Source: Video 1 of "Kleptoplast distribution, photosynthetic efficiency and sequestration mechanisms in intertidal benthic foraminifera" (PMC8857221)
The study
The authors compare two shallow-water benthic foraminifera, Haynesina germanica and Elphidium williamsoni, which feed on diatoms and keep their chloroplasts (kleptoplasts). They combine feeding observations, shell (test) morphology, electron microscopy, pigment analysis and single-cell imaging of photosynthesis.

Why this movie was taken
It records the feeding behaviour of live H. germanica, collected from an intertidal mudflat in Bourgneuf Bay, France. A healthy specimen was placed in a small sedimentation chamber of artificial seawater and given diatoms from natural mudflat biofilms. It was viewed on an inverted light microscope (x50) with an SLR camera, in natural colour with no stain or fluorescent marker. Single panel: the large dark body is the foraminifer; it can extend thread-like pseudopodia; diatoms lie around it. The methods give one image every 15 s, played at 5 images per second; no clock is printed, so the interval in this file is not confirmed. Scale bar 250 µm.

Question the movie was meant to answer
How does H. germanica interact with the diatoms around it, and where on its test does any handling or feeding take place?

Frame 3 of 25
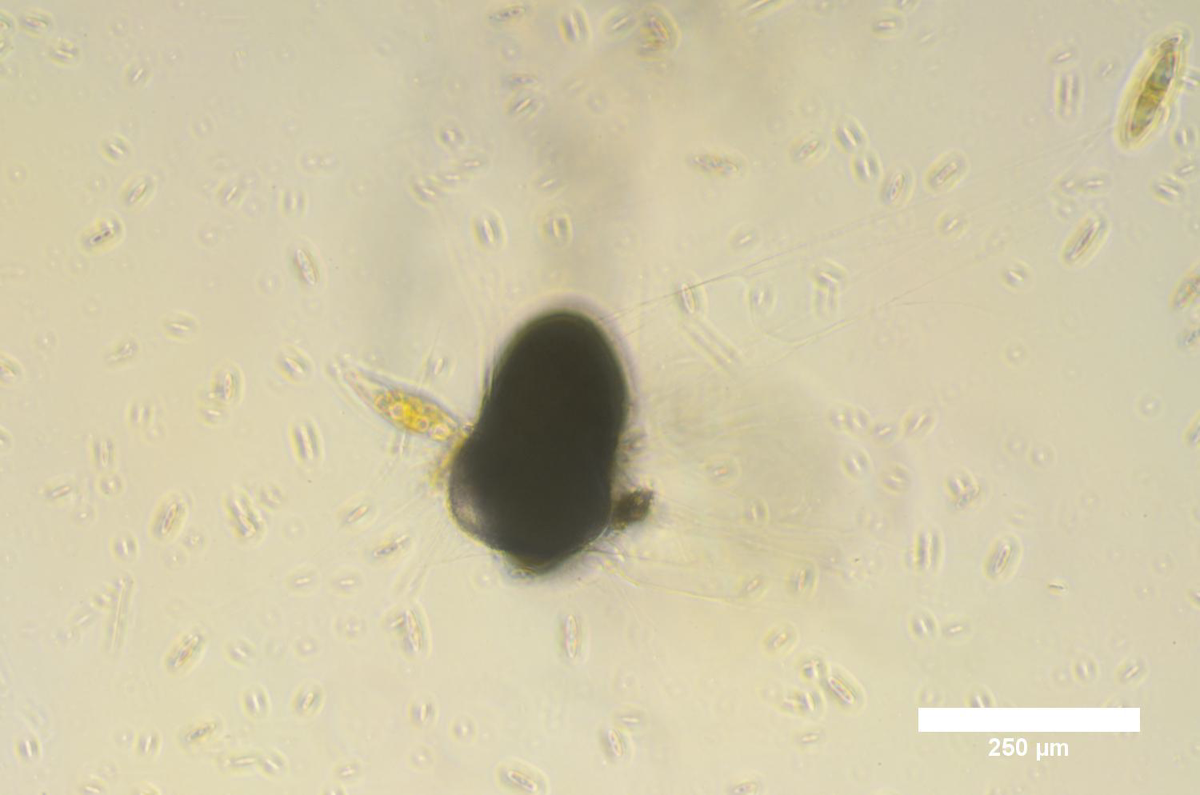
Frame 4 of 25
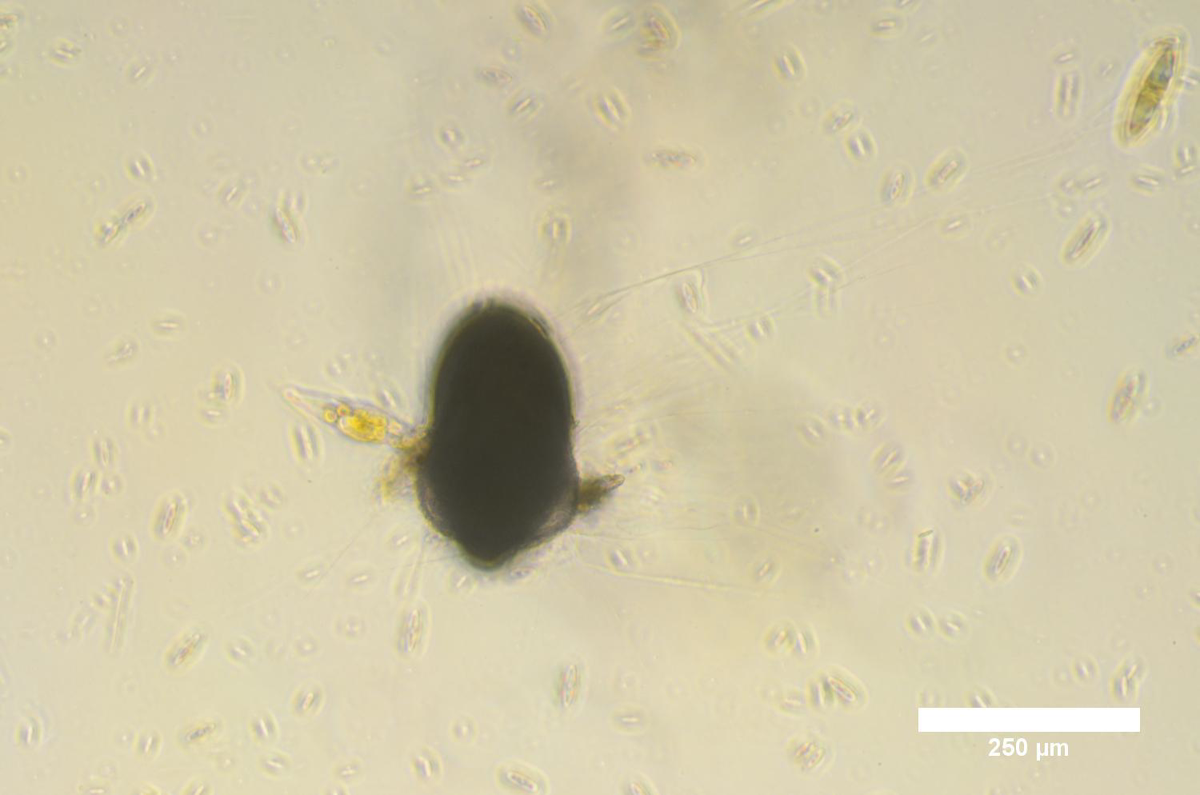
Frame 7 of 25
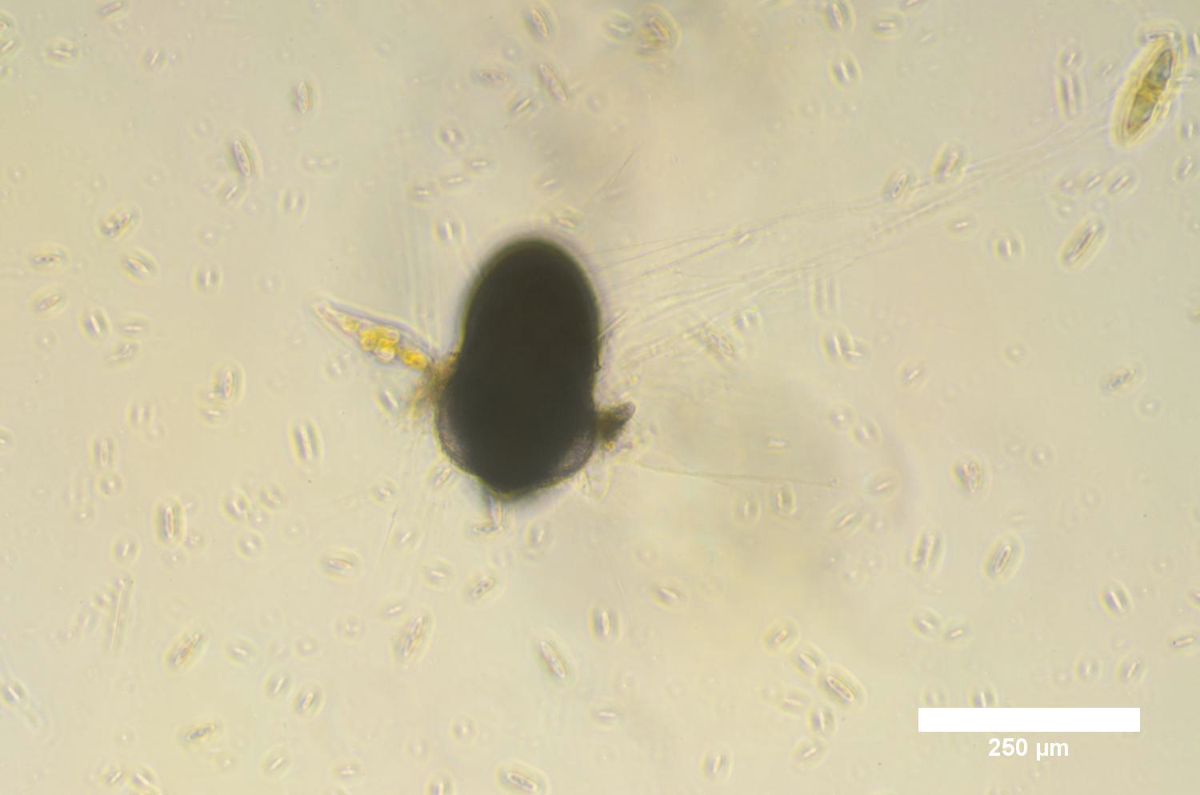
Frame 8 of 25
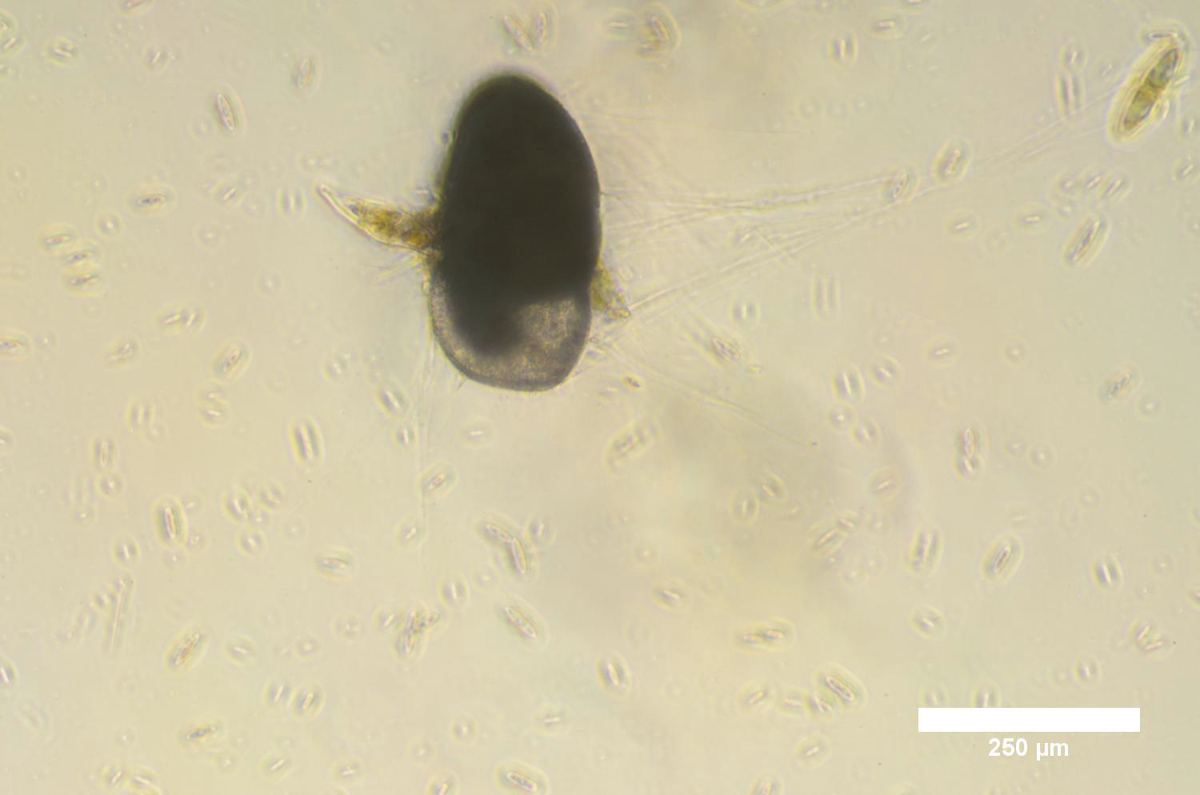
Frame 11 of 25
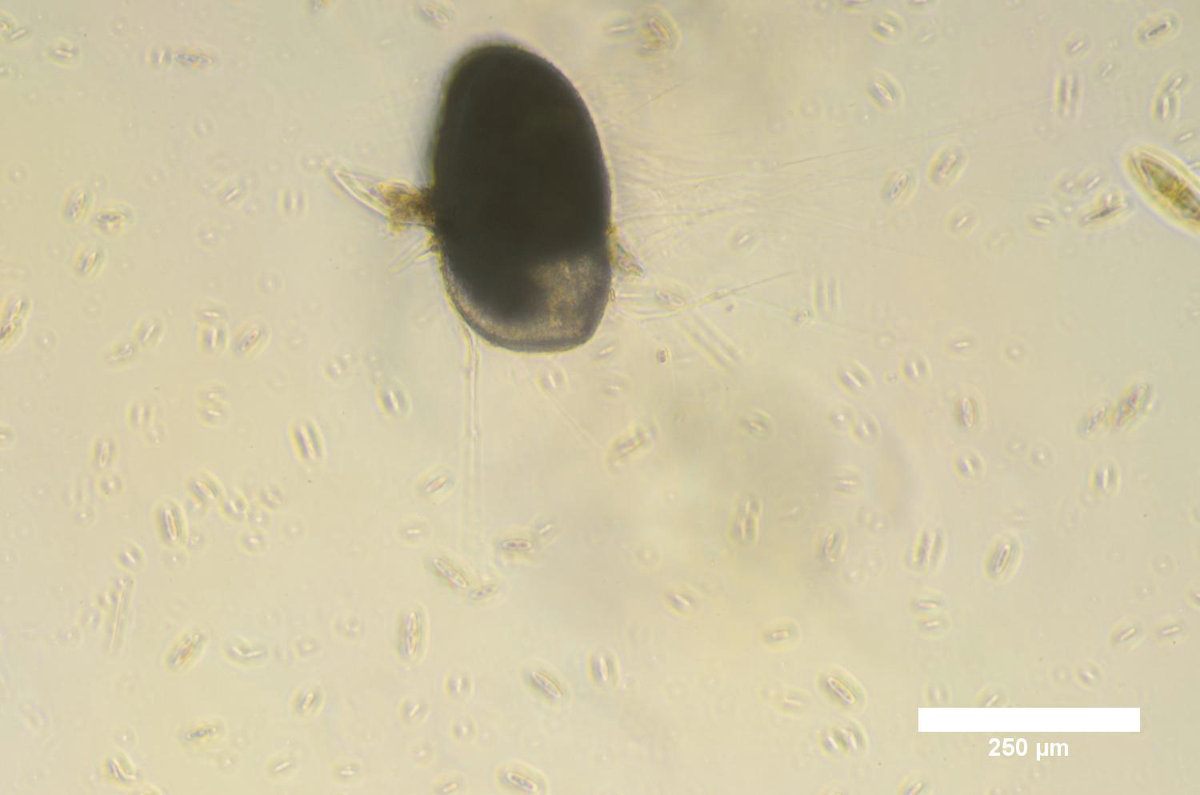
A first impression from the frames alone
Held diatom is emptied through one end after its contents round up into droplets. Seen: the diatom's contents become rounded bodies (frames 3-5), then a lobed chain reaching the held tip (frames 6-7). The exposed frustule keeps much the same length between frames 4 and 7. The outer half is clear by frame 11 and nearly all of the visible shell by frame 14. Inference: the contents move relative to the silica, so a pseudopodium probably enters through a breach at the held end and hauls out cytoplasm and plastids. The rounding may mark loss of the diatom's plasma membrane, or oil droplets. The background does not say whether prey is sucked, squeezed or hauled out. Rolling exaggerates the change after frame 7.

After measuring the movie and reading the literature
Foraminifer empties one held diatom
In one filmed meal, a shelled single-celled predator holds a glass-walled alga against its shell; the alga's golden droplets give way to a brown grainy mass, the last of it lies at the held end, and a clear shell of about the original visible length remains.

What cannot be tested comes first. The movie resolves no breach in the frustule, carries no marker for whose cytoplasm lies inside it, and shows one diatom eaten by one foraminifer. What follows describes that one event.

Haynesina germanica is known to crack large diatoms at its toothed aperture and remove the contents, leaving the silica outside. This movie shows such a meal, and the first reader's main point holds: the held diatom is emptied, with the last visible contents at the held end. In the part of the shell 10-85 px from its free tip, never covered in frames 2-12, yellow pixels fall from about 1280 in frame 8 to 650 in frame 11 and 291 in frame 12. When the shell is exposed again in frames 21-23 they number 15-48, over a visible length of 139-150 px against 122-130 px early on. Turning alone cannot do that. It does distort the middle of the story: only 89-115 px are exposed in frames 8-12, and frames 13-14 are partly covered.

These figures replace an earlier measurement of mine whose tip landmark was wrong in frame 11. The corrected retreat of the contents is modest: outer edge 31 px from the free tip in frame 8, about 45 px in frames 11-12.

Two parts of the reading are weaker. Rounded golden bodies are clear in frames 3-7, but frames 1-2 are softer and already look lobed, so their formation is not shown. And the contents do not simply flow to the held tip: between frames 4-5 and 6-7 they spread outward, the edge moving from 42-47 to 30-33 px.

A stage was missed. At frames 7-8 the gold bodies give way to a brown fibrous mass joined to material at the held end; the red/blue absorbance ratio rises from 0-0.1 to 0.34-0.51. It is tempting to see the foraminifer's cytoplasm entering and returning with the plastids. Three results count against that: an intact free diatom has a ratio of 0.27-0.38, the step coincides with the largest body movement (158 px), and in frame 12 some of the mass lies outside the shell. Broken or compacted plastids, or overlying material, fit as well.

Video 2 shows another species with an apparently emptied diatom, too coarse for these stages. The source paper reports cracking and extraction for this very video, and PMC9666909 repeats that H. germanica sucks out contents and leaves the frustule. Figures 1 and 2 and the supplement add no feeding sequence. Austin et al. 2005, which may hold the stages, was not available. The emptying is already known; its fine sequence is a modest single-case lead.

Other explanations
(1) Diatom plastids and cytoplasm break up or mix, scatter more light, and are squeezed or drawn out with no foraminiferal cytoplasm inside: about 0.4. FOR: free-diatom colour control. AGAINST: fibrous continuity with outside mass. Untested.
(2) Brown ectoplasm or debris lies over the frustule and the movement at frames 7-8 brings it into view: about 0.25 as main cause of the brown change. FOR: 158 px movement, protrusion in frame 12. AGAINST: the mass mostly follows the frustule outline in frames 8 and 11, and this does not explain the final clear shell.
(3) Emptying is only occlusion or turning: under 0.05. FOR: 89-115 px exposed in frames 8-12, cover in frames 13-14. AGAINST: clear shell over 120-150 px in frames 20-23.
(4) Droplets are oil, or lobes after membrane loss, or contracted plastids: cannot tell, no stain.
(5) Diatom already dead or damaged, or droplets a stress response before capture: cannot exclude, since frame 1 already shows it held. One free large diatom keeps paired smooth plastids, but may be another species; n = 1.

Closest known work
Nearest opened: PMC8857221, the source; same movie, reports cracking and removal of cytoplasm at the aperture. Left over: droplets, outward spread, brown stage, lingering dark-centred body, in one event.
PMC9666909 (opened, passages): H. germanica cracks large diatoms and sucks out contents while reticulopods hold the frustule outside, citing Austin et al. 2005. Same outcome; stages not in passages read.
PMC3866275 (opened, passages): apertural teeth, impaled diatoms, credits Austin et al. 2005. No live time course in passages read.
PMC11358034 (opened, passages): Strigomyxa ruptor extracts a cleaved desmid with a feeding pseudopodium; analogous, but inside a food vacuole and a green alga.
PMC11893160 (not opened; abstract opening only): Vampyrella extracts protoplasts after local wall perforation.
Austin et al. 2005, Mar. Micropaleontol. 57:68-73: not found in PMC, not read; may already describe the stages.

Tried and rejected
A check distances: withdrawn, tip landmarks wrong (up to about 25 px in frame 11); its retreat from 36 to 66 px shrinks to 31 to about 45 px, and its 'at most 3% hidden' becomes 0% for 10-85 px but up to 19% for 10-115 px. Occlusion as the whole explanation: rejected. Drift of about 50 px from phase correlation: false, direct search gives 0-2 px. Colour as proof of foraminiferal cytoplasm: rejected by free-diatom control. Free-diatom ratio in frames 15-25: failed crop, 6-47 pixels, not used. Rounding onset at frame 3: not accepted. One-way hauling from frame 3: not supported. Droplet counts by mask: unusable, touching bodies merge.

